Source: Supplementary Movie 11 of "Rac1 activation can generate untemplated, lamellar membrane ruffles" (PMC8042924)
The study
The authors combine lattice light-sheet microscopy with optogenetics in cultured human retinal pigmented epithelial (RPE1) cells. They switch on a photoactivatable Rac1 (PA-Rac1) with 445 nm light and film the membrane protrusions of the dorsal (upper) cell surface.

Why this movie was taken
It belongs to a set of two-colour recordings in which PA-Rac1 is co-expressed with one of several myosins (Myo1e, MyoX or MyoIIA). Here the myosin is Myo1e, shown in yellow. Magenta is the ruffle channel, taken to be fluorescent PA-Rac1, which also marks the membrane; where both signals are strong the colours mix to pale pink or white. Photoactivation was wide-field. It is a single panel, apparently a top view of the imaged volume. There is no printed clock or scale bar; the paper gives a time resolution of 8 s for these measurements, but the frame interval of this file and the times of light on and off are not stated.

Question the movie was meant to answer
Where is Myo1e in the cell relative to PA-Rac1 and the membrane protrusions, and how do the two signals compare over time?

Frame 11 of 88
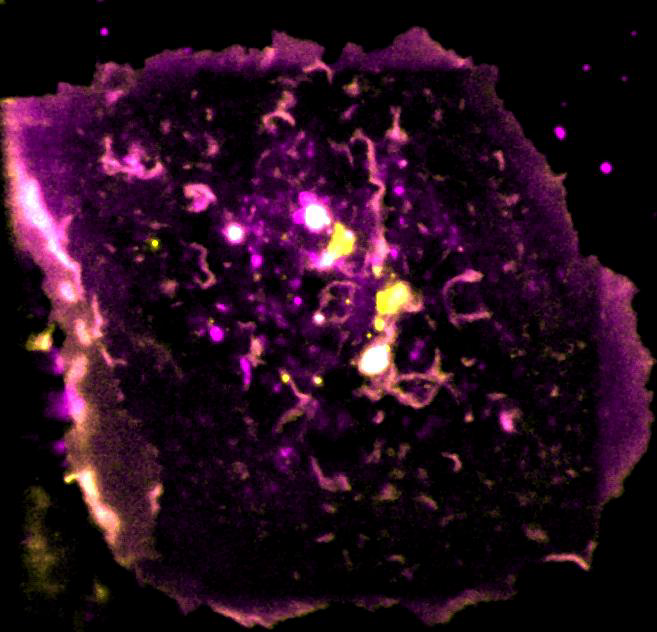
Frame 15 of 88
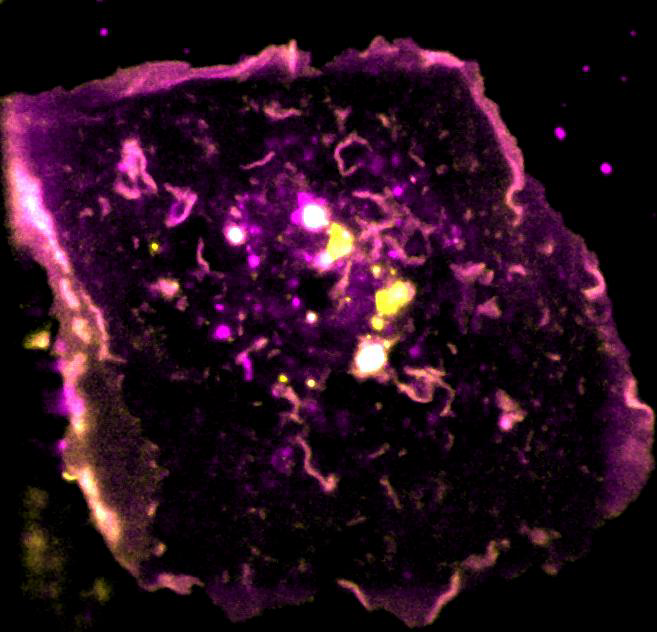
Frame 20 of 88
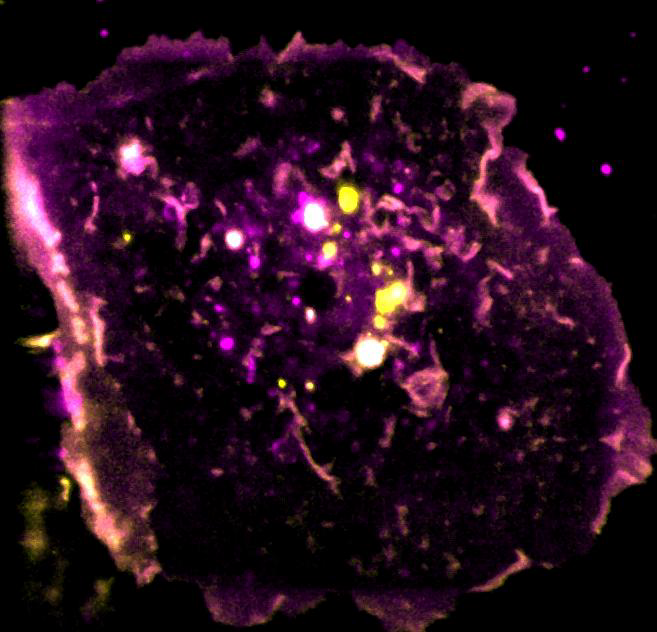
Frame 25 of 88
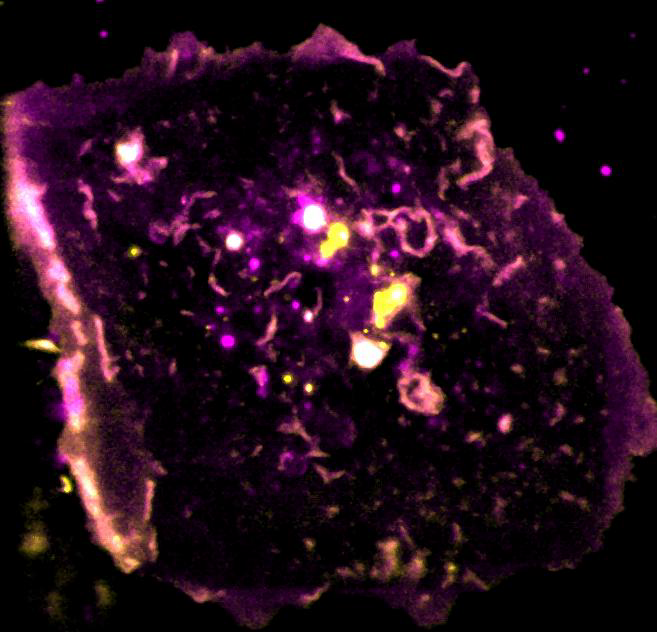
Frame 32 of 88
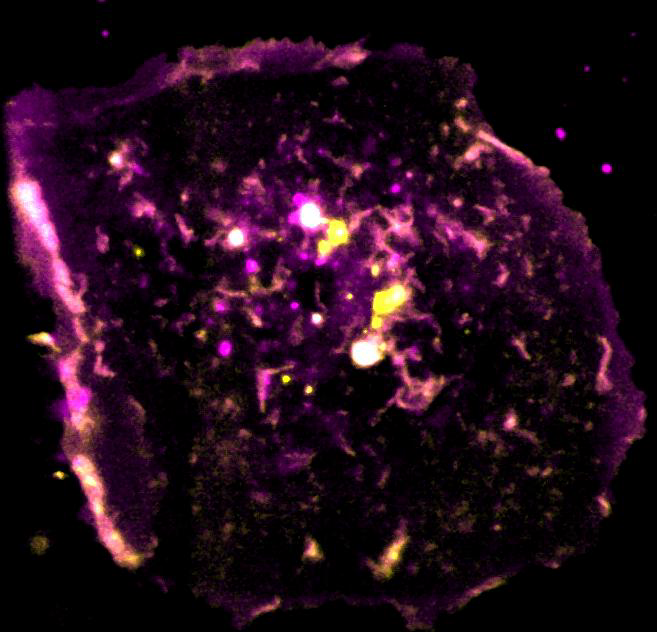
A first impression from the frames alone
One dorsal site makes loops, filled patches and rings for about 50 frames without a visible sealed vesicle. Seen: a ruffle near the same place is a loop by frame 13, a filled patch around 18-20, a ring at 23-25, ragged or adjoining rings at 32-40, and an open cup-like rim around 48-58. Individual ridges elsewhere mostly last 2-5 frames. Inference: a fixed patch of cortex may repeatedly start cups that stall. Work cited in the notes (macrophages, PMC8203412) found that persistent Rac1 activation stalls cups and that closure follows deactivation. Light timing here is unknown, so the link is a hypothesis.

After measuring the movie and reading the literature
One spot keeps folded membrane throughout the film
In the one cell filmed, one spot on the upper surface carries folded membrane throughout the film, shifting between loops, patches and rings without a visible gap; whether this is one open cup or a crowd of folds, and whether light-activated Rac1 holds it, was not tested.

Three tests that the mechanism needs cannot be run on this file: when the light was on, whether the cup seals in three dimensions, and whether it takes up dextran. The finding is one site in one cell.

The observation itself stands. Beside the lowest white body, folded dorsal membrane appears as a loop at frames 11-15, a filled patch at 17-22, a ring at 24-31, adjoining rings at 38-39, an open rim at 46-55 and a large ring at 56-61. It is present from frame 1 and outlasts frame 61.

The place is unusual. Over frames 9-61 its ridge cover is 0.415 against an interior median of 0.137, the highest disc in the interior and in each colour. Ruffles are generally denser near the central bodies, yet none of 40 discs at similar distance matches it. Random displacement of 5-15-frame blocks never reproduced it; 25-frame blocks did in 1-2.3% of trials. After frame 61 it is no longer the top site, and two other places also keep ruffles for 65-66 frames.

Is it one structure or many? A linked ridge runs through all 88 frames with no empty frame in 9-61. At the strictest threshold 1 of 119 control discs does the same, at the loosest 10. That speaks against separate cups starting after pauses. But the outline turns over about as fast as elsewhere, and object linking breaks the site into tracks of at most 15 frames. So one remodelling cup-like complex is my preferred reading at about 45%, with a crowd of ruffles on a favoured central spot at about 30%.

Stalling is a hypothesis. The paper says PA-Rac1 can hold ruffling before engulfment, with release on light-off. In PA-Rac1 macrophages a membrane dye shows that such cups are open. Movie 10 shows one ruffle curling to a compact ring and vanishing from view, so such compaction can be seen from above. Here no similar ending was seen, but a small bright spot at frames 60-64 could be a vesicle or a fold, and the view looks like a projection with clipped blacks. 'Not seen to seal' is all that can be said.

Figure 5d shows this structure, unboxed and undiscussed. Recurring rings at one place and unclosed PA-Rac1 cups are both in print. What is added is a measured record of one site, so this is a new case of a known kind and of modest interest.

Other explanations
(a) Unrelated or successive ruffles crowding a favoured spot on the high central surface, about 30%. For: cover falls with distance from the bright bodies (0.18-0.19 within 70 px, 0.05 beyond 160 px); turnover is ordinary; other central places hold ruffles for 65-66 frames. Against: 0 of 40 discs at similar distance match its mean or minimum cover.
(b) Repeated initiation of separate stalled cups on a fixed cortical patch (the first reader's reading), about 15%. For: three ring episodes by eye (24-31, 38-39, 56-61). Against: 0 empty frames in 9-61 and an unbroken linked ridge; fibroblast rings that recur at one place typically do so every 5-6 min.
(c) Vesicles sealing unseen, about 8%. For: a small bright spot beside the cup at 60-64 (size judged by eye), and the large ring becomes a patch by 62-64. Against: folded membrane persists there, and the spot may be a fold.
(d) Drift, bleed-through or display artefact, about 2%. Drift is smaller than the disc, and the site ranks first in both channels.

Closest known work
Nearest: PMC8203412 (passages opened). PA-Rac1 in RAW264 macrophages: continuous light gives unclosed cups, about 70% later disappear without closing, and FM4-64 dye shows they are open. Same: PA-Rac1, cups. Differs: macrophage, known light timing, dye test. What is left as new: a frame-by-frame record and occupancy test of one site in one RPE1 cell.
PMC4289068 (passages opened): fibroblast circular dorsal ruffles reappear periodically at the same position. Differs: no optogenetics, distinct cycles with recovery.
PMC8355319 (passages opened): lattice light-sheet of macrophages; a single ruffle area often yields several macropinosomes, and with PI3K blocked apparent macropinosomes collapse back.
PMC3737501 (Fujii 2013): tried, not in the collection. PMC7616836 and PMC7614961: abstracts only.

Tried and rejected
Using the 83-frame track as support: rejected, it ends about 46 px away. Six-frame overlap as proof of one stable object: rejected, near the median elsewhere. Space-time linking as proof on its own: rejected, at the low threshold 10 of 119 control discs also span the film. Enclosed-hole counts: rejected, the window includes gaps around the bright body. Automatic light-label reading in movies 3, 5 and 10: missed or misread labels visible by eye, so no on/off comparison. Movie 3 occupancy: not separable from a static body. A vesicle leaving at 60-64: one suggestive spot, no 3D data.

